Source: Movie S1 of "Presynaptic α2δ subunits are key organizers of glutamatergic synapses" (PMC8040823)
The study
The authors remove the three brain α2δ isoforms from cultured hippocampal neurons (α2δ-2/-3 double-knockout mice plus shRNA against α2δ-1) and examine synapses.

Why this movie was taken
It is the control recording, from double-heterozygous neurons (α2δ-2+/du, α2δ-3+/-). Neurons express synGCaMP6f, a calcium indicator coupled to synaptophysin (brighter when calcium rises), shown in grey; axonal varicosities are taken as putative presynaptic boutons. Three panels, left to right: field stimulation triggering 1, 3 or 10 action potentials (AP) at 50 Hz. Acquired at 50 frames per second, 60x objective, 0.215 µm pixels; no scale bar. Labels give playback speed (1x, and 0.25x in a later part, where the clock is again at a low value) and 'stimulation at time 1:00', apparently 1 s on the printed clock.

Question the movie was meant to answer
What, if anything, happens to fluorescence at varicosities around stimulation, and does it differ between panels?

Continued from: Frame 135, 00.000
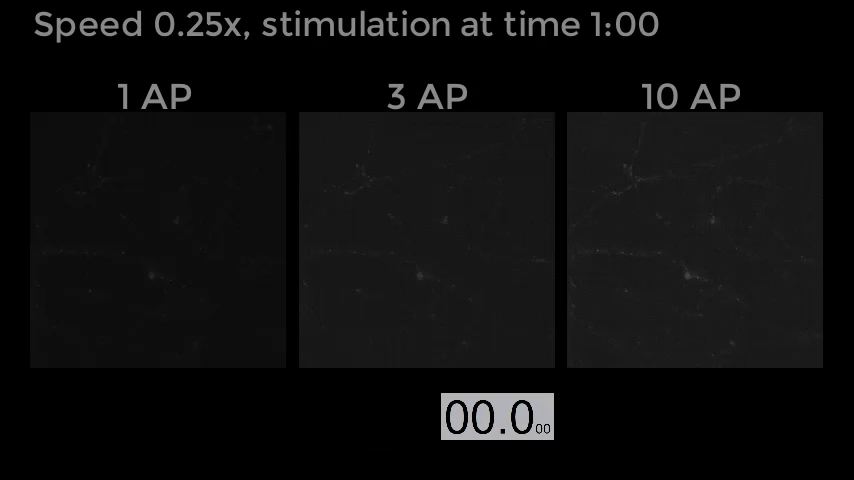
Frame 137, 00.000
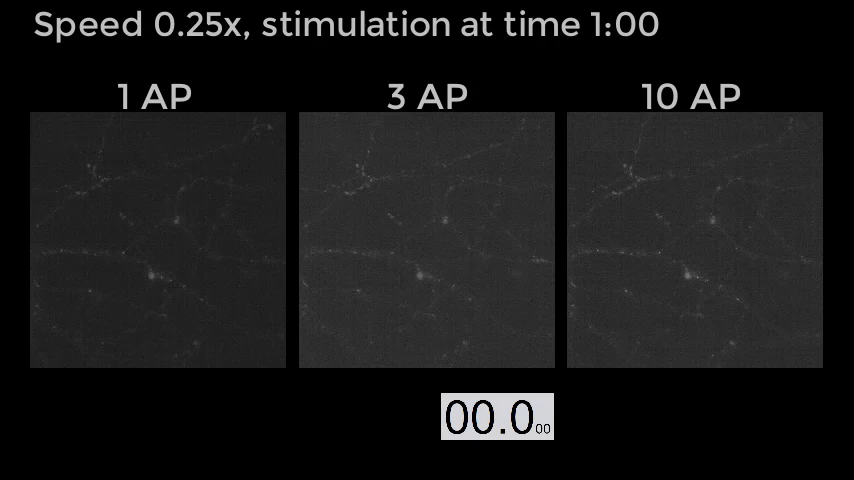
The boutons are still at rest: the clock holds at 00.000, and the brightening spreads over cell-free background and lettering as the fade-in continues. The 3 AP background is now slightly paler than the 10 AP one, as it was in the first playback, but the fade is still uneven: the 10 AP panel has regained about two-thirds of its full brightness and the 1 AP panel a little under half. The background lags in the same way as the boutons, and the fade-out ran through the same steps in reverse. The order of appearance therefore comes from staggered fades, and gives no sign of higher resting calcium in the 10 AP boutons.

Thin axon stretches between varicosities can now be followed in all three panels, much dimmer than the beads. This fits synaptophysin holding most of the indicator on clustered vesicles, with a little probably on travelling vesicles or axonal membrane. Even the dim boutons are approaching a usable baseline, which the small single-spike response needs.

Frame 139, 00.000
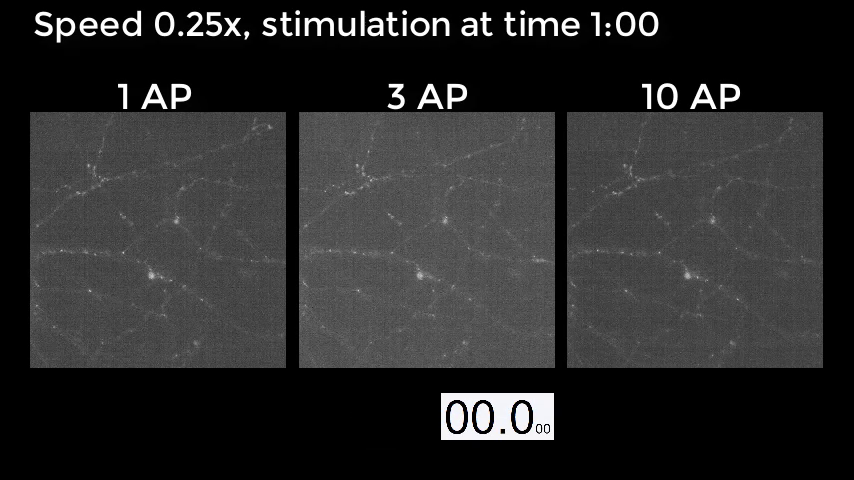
The boutons are at rest. The clock still reads 00.000, so the last brightening, shared by lettering and cell-free background, is the fade finishing and not calcium entry. The 1 AP boutons now stand out about as clearly as those in the 10 AP panel, over a similar or slightly paler background. The earlier 10 AP lead has gone, so there is no visible sign of higher resting calcium there. The 3 AP background remains the palest, between the axons as well as along them.

If these are the same axons tested in turn, the similar starting levels suggest that each trial began after calcium from any previous one had been cleared, though the trial order is not given. Resting calcium in terminals is usually well below GCaMP6f's half-saturation level, where its cooperative binding makes small rises hard to see. Even dim boutons now offer a baseline for the single-spike test, but one spike may still produce only a faint signal.

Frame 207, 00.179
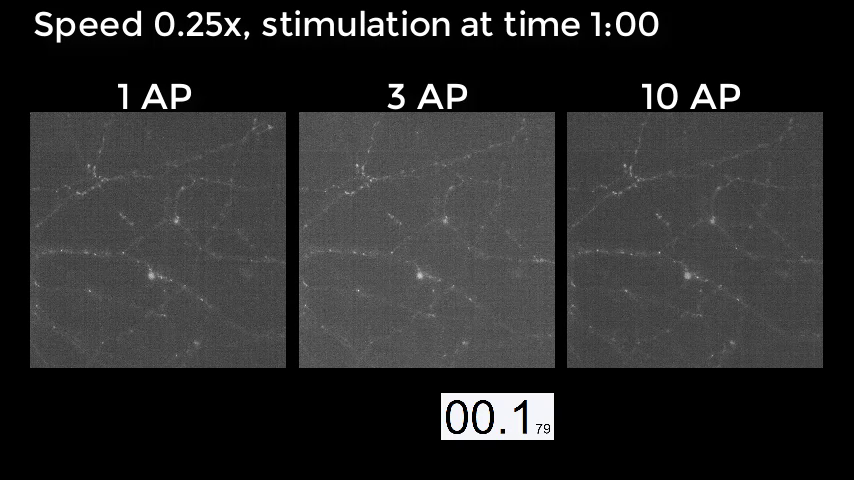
The boutons remain at resting calcium as the clock begins to run, reaching 00.179. The large swelling, the forked axon's cluster of beads and the smaller varicosities hold their brightness in all three panels, and no axon lights up along its length. Thin shafts and the faintest beads come and go singly, without neighbouring boutons following, as noise and compression would produce; a spike should raise calcium at many boutons of one axon together.

Voltage-gated channels are probably almost all closed, with pumps and exchangers balancing the leak. For most of the time that the clock reads 00.000 a single still picture is held, so those frames show no physiology. The recording itself starts shortly before the clock first ticks, and its pictures are those that opened the real-time playback, each now held longer. This is the same trial shown again, not a repeat of the experiment. The clock is only a rough guide, so onset is better judged from the boutons themselves.

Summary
In these control axons, spikes open presynaptic voltage-gated calcium channels, and synGCaMP6f on synaptic vesicles brightens as calcium enters the boutons. Buffers, pumps and exchangers then lower calcium again; this machinery is known from other work and not resolved here. In the 1x playback, the varicosities stayed at rest until after an apparent stimulus marker came on at 00.928. The first rise came at 00.979, and by 01.053 the 10 AP boutons flared together along nearly every branch. Averaged over about 100 beads, brightness above background rose by about 120% after 10 AP, 30% after 3 AP and 20% after 1 AP. The 10 AP signal was near half by 01.179, faint by 01.354 and about 5% of its peak at 01.778, with a small tail fading to about 1% by 02.5. No second synchronous rise followed. Later dimming was an editing fade. The 0.25x replay goes on through the stimulus and shows the same pictures held four times longer, so it repeats the same graded rise and decay, with no new trial and no finer timing. Matching beads across panels indicate that one set of axons received all three trains.

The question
Varicosities brightened synchronously just after stimulation and returned to near baseline within about a second. The response differed between panels: strong after 10 AP, modest after 3 AP, and small after 1 AP, where it is hard to see by eye but about 14 times the baseline fluctuation of the bouton average. About 95%, 60% and 40% of beads chosen at rest rose individually above noise, against about 2% by chance. The movie therefore answers the question for all three trains, though not for every single bouton after 1 AP. Timing is less secure. The same pictures carry clock readings that differ by about 50 to 75 ms between the two playbacks around the response, so the marker and clock are only roughly aligned to the recording. The 10 AP rise also took about two 33 ms pictures, less than the 180 ms train should last, which remains unexplained. GCaMP6f's nonlinearity prevents reading calcium per spike, and one control recording cannot show what α2δ loss does.

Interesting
1. The brightest site did not respond. The largest swelling brightened in no panel, and the second brightest bead little or not at all, while some boutons barely visible at rest flared after 10 AP. Among the other beads, brighter ones tended to gain more signal in absolute terms, as more indicator would produce, but not relative to their baseline. The swelling may hold abundant indicator with few channels, have high resting calcium, or not be a presynaptic bouton. Confidence is high for the missing response, low for its cause. Ionomycin calibration and staining for Bassoon and Cav2.1 would help.

2. Ten spikes gave about six times the signal of one, with the response to three in between. Calcium may sum across spikes, and the indicator's cooperativity (PMC5138832) may compress small rises and saturation large ones. Confidence is high for the grading, low for the mechanism. Averaging repeated single-spike trials and using a more linear, low-affinity indicator would separate these.

3. Bead positions matched across panels, suggesting that vesicle clusters stayed anchored between trials, although some vesicles are known to exchange between boutons (PMC2908741). Confidence is moderate, since trial order and intervals are not given. Longer imaging with photoactivatable synaptophysin could show whether individual vesicles exchange between stable clusters.

